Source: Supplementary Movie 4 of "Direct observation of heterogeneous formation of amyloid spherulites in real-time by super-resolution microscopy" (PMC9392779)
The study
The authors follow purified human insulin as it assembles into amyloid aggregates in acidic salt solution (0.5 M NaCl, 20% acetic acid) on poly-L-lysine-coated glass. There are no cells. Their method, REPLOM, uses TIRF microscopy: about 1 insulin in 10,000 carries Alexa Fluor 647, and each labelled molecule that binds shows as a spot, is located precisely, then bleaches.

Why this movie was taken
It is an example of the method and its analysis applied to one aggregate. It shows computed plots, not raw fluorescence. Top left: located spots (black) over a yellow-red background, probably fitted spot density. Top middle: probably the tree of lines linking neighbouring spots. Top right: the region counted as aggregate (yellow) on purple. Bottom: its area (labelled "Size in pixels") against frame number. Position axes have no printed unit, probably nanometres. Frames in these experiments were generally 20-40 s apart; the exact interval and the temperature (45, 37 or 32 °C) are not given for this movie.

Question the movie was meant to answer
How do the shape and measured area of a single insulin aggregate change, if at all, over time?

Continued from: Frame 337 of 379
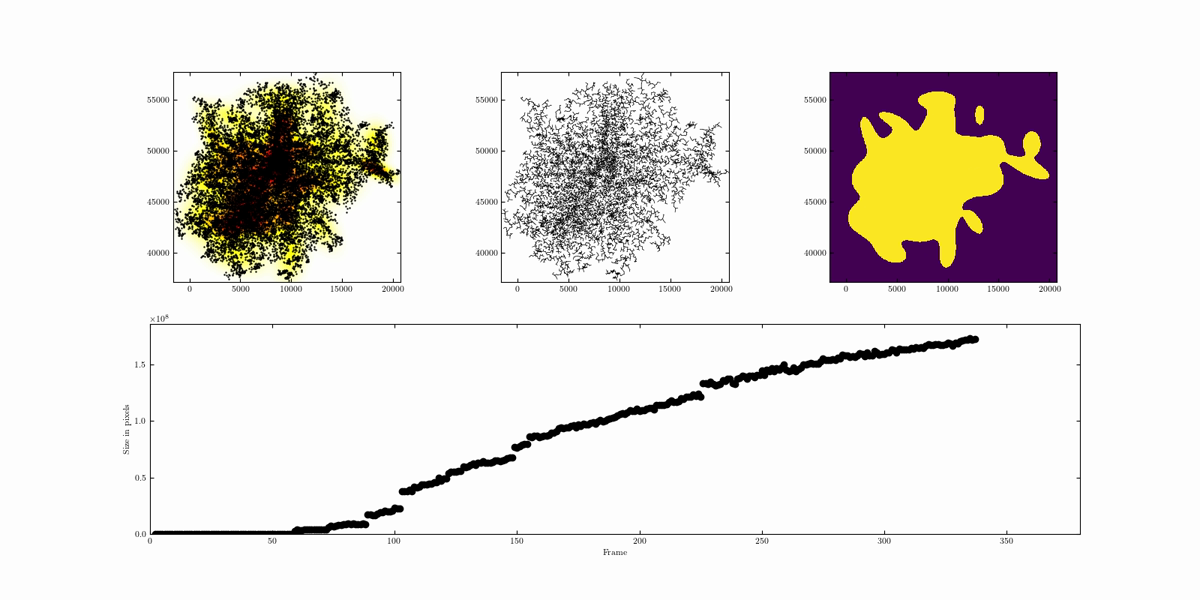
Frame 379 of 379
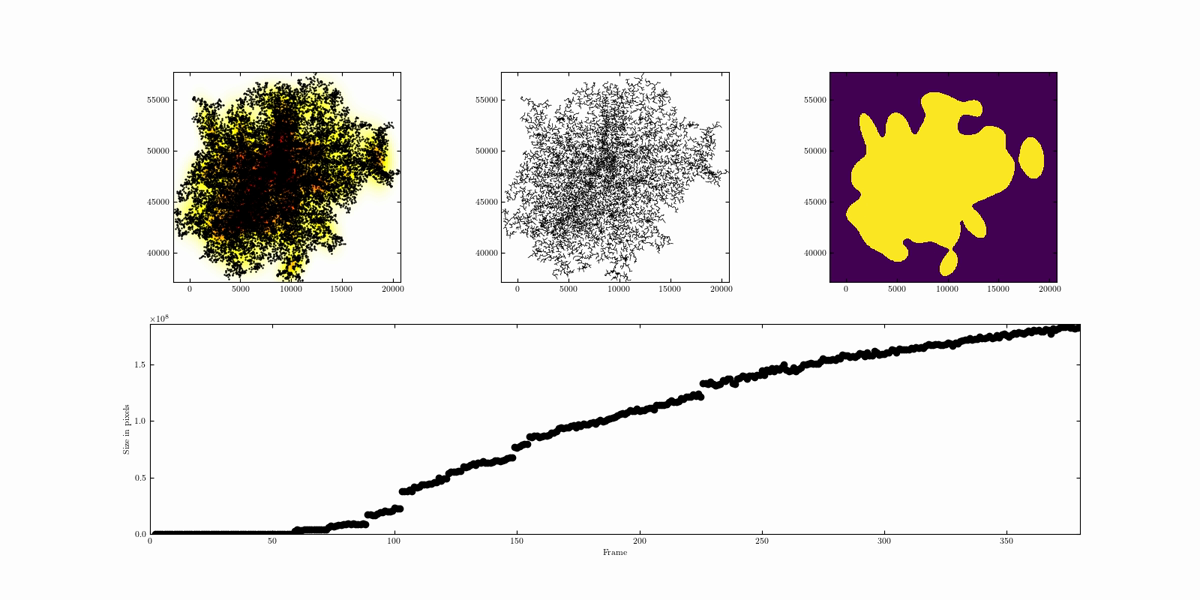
Insulin is still joining the aggregate at the end, mostly thickening it from within. Interior links get denser, while the outer tips barely move. The right flank is the clearest exception, advancing about 1,000 units toward the far-right group. That group is outlined as a separate island in this last frame, but only briefly: it is joined in about three-quarters of the frames since 337, more often than before. The gap therefore keeps filling with insulin, although true fibril contact is not shown.

The area rises about 6% in 42 frames, close to the previous rate per frame, so growth is slow but has not clearly stopped. The last points sit against the plot's upper limit, so their flattening is not evidence of a plateau.

Overall, the aggregate's measured area passes from a flat start, when only a compact cluster was counted although insulin was binding elsewhere, through faster growth, exaggerated by joining steps, to gradual slowing. Its shape goes from elongated to broad and lobed, probably through binding and branching on many sides, with merging a possible contributor. Binding hardly weakens while the edge slows, which points to infilling more than to monomer shortage; crowded ends and growth beyond TIRF's reach remain unresolved.

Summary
In acid, partly unfolded insulin can form cross-β fibrils whose ends, and often sides, recruit more monomer. Here, rare labelled insulins report where molecules join. Counted area stays near zero until about frame 58, roughly 20-40 minutes at the usual intervals, but only because a compact cluster is being counted; insulin is already binding at scattered sites. By frame 88 the aggregate is a core with a narrow arm. It incorporates the lower-left group at frame 102, then widens on most flanks, becoming broad and lobed by frame 149. Several area jumps (near frames 88, 102, 149 and 225) reflect the joining of insulin that had mostly already bound. Between them, area rises fairly steadily from about frames 155 to 225, then more slowly, at roughly half that rate after frame 290. Insulin keeps binding, increasingly inside the existing outline, to frame 379. Side branching or secondary nucleation probably spreads the binding sites, but individual fibrils are never resolved, and merging of separate aggregates may contribute.

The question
The movie answers this partly. Measured area clearly increases, from near zero (frame 10) to about 9 million pixels (frame 88, just before a jump), 77 million (149), 140 million (243) and 180 million (379). One pixel matches one squared position unit, so if those are nanometres the aggregate ends near 180 µm². Growth has a flat start, a faster phase and gradual slowing. Shape changes from a core with one arm (88) to an elongated body nearly three times as long as wide (102), then a broad, lobed, rounder one (149-379). What stays uncertain is whether this is truly one aggregate, because groups are joined and split by the analysis. The far-right group is counted from about frame 225, first bridged near 272, then joined and split repeatedly, more often joined toward the end. No plateau is shown, and one example cannot establish typical growth.

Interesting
1. The core and lower-left part stay densest, and they gathered molecules before they were joined. They could be two nuclei that merged or one unevenly branching network. Other work finds elongated insulin aggregates consistent with several nucleation sites, beside radially grown ones (PMC10897458). I lean only slightly toward two. Denser labelling from the start, or electron microscopy of the same aggregate, would show whether fibrils radiate from two centres.

2. Insulin continues binding inside the aggregate while its edge slows. New links form fastest between about frames 196 and 290 and only slightly slower later, and the share inside the existing outline rises from about a quarter (102-149) to 60% (337-379). That argues against early monomer depletion. Fibril sides may offer new sites, or interior gaps may simply be filling; the cause is not shown. Adding fresh monomer late would test depletion, if the edge speeds up, and three-dimensional imaging would test upward growth.

3. The early arm hardly lengthens between frames 86 and 196 while other flanks spread by thousands of units, then advances about 1,300 units by frame 243. Its fibril ends were therefore probably not permanently blocked; it may be a bundle growing mainly sideways, or its tip may have waited for new fibrils to nucleate. Confidence is low from one aggregate. Supplying a second dye colour later would show when its tip accepts insulin, and many aggregates would show whether such pauses recur.

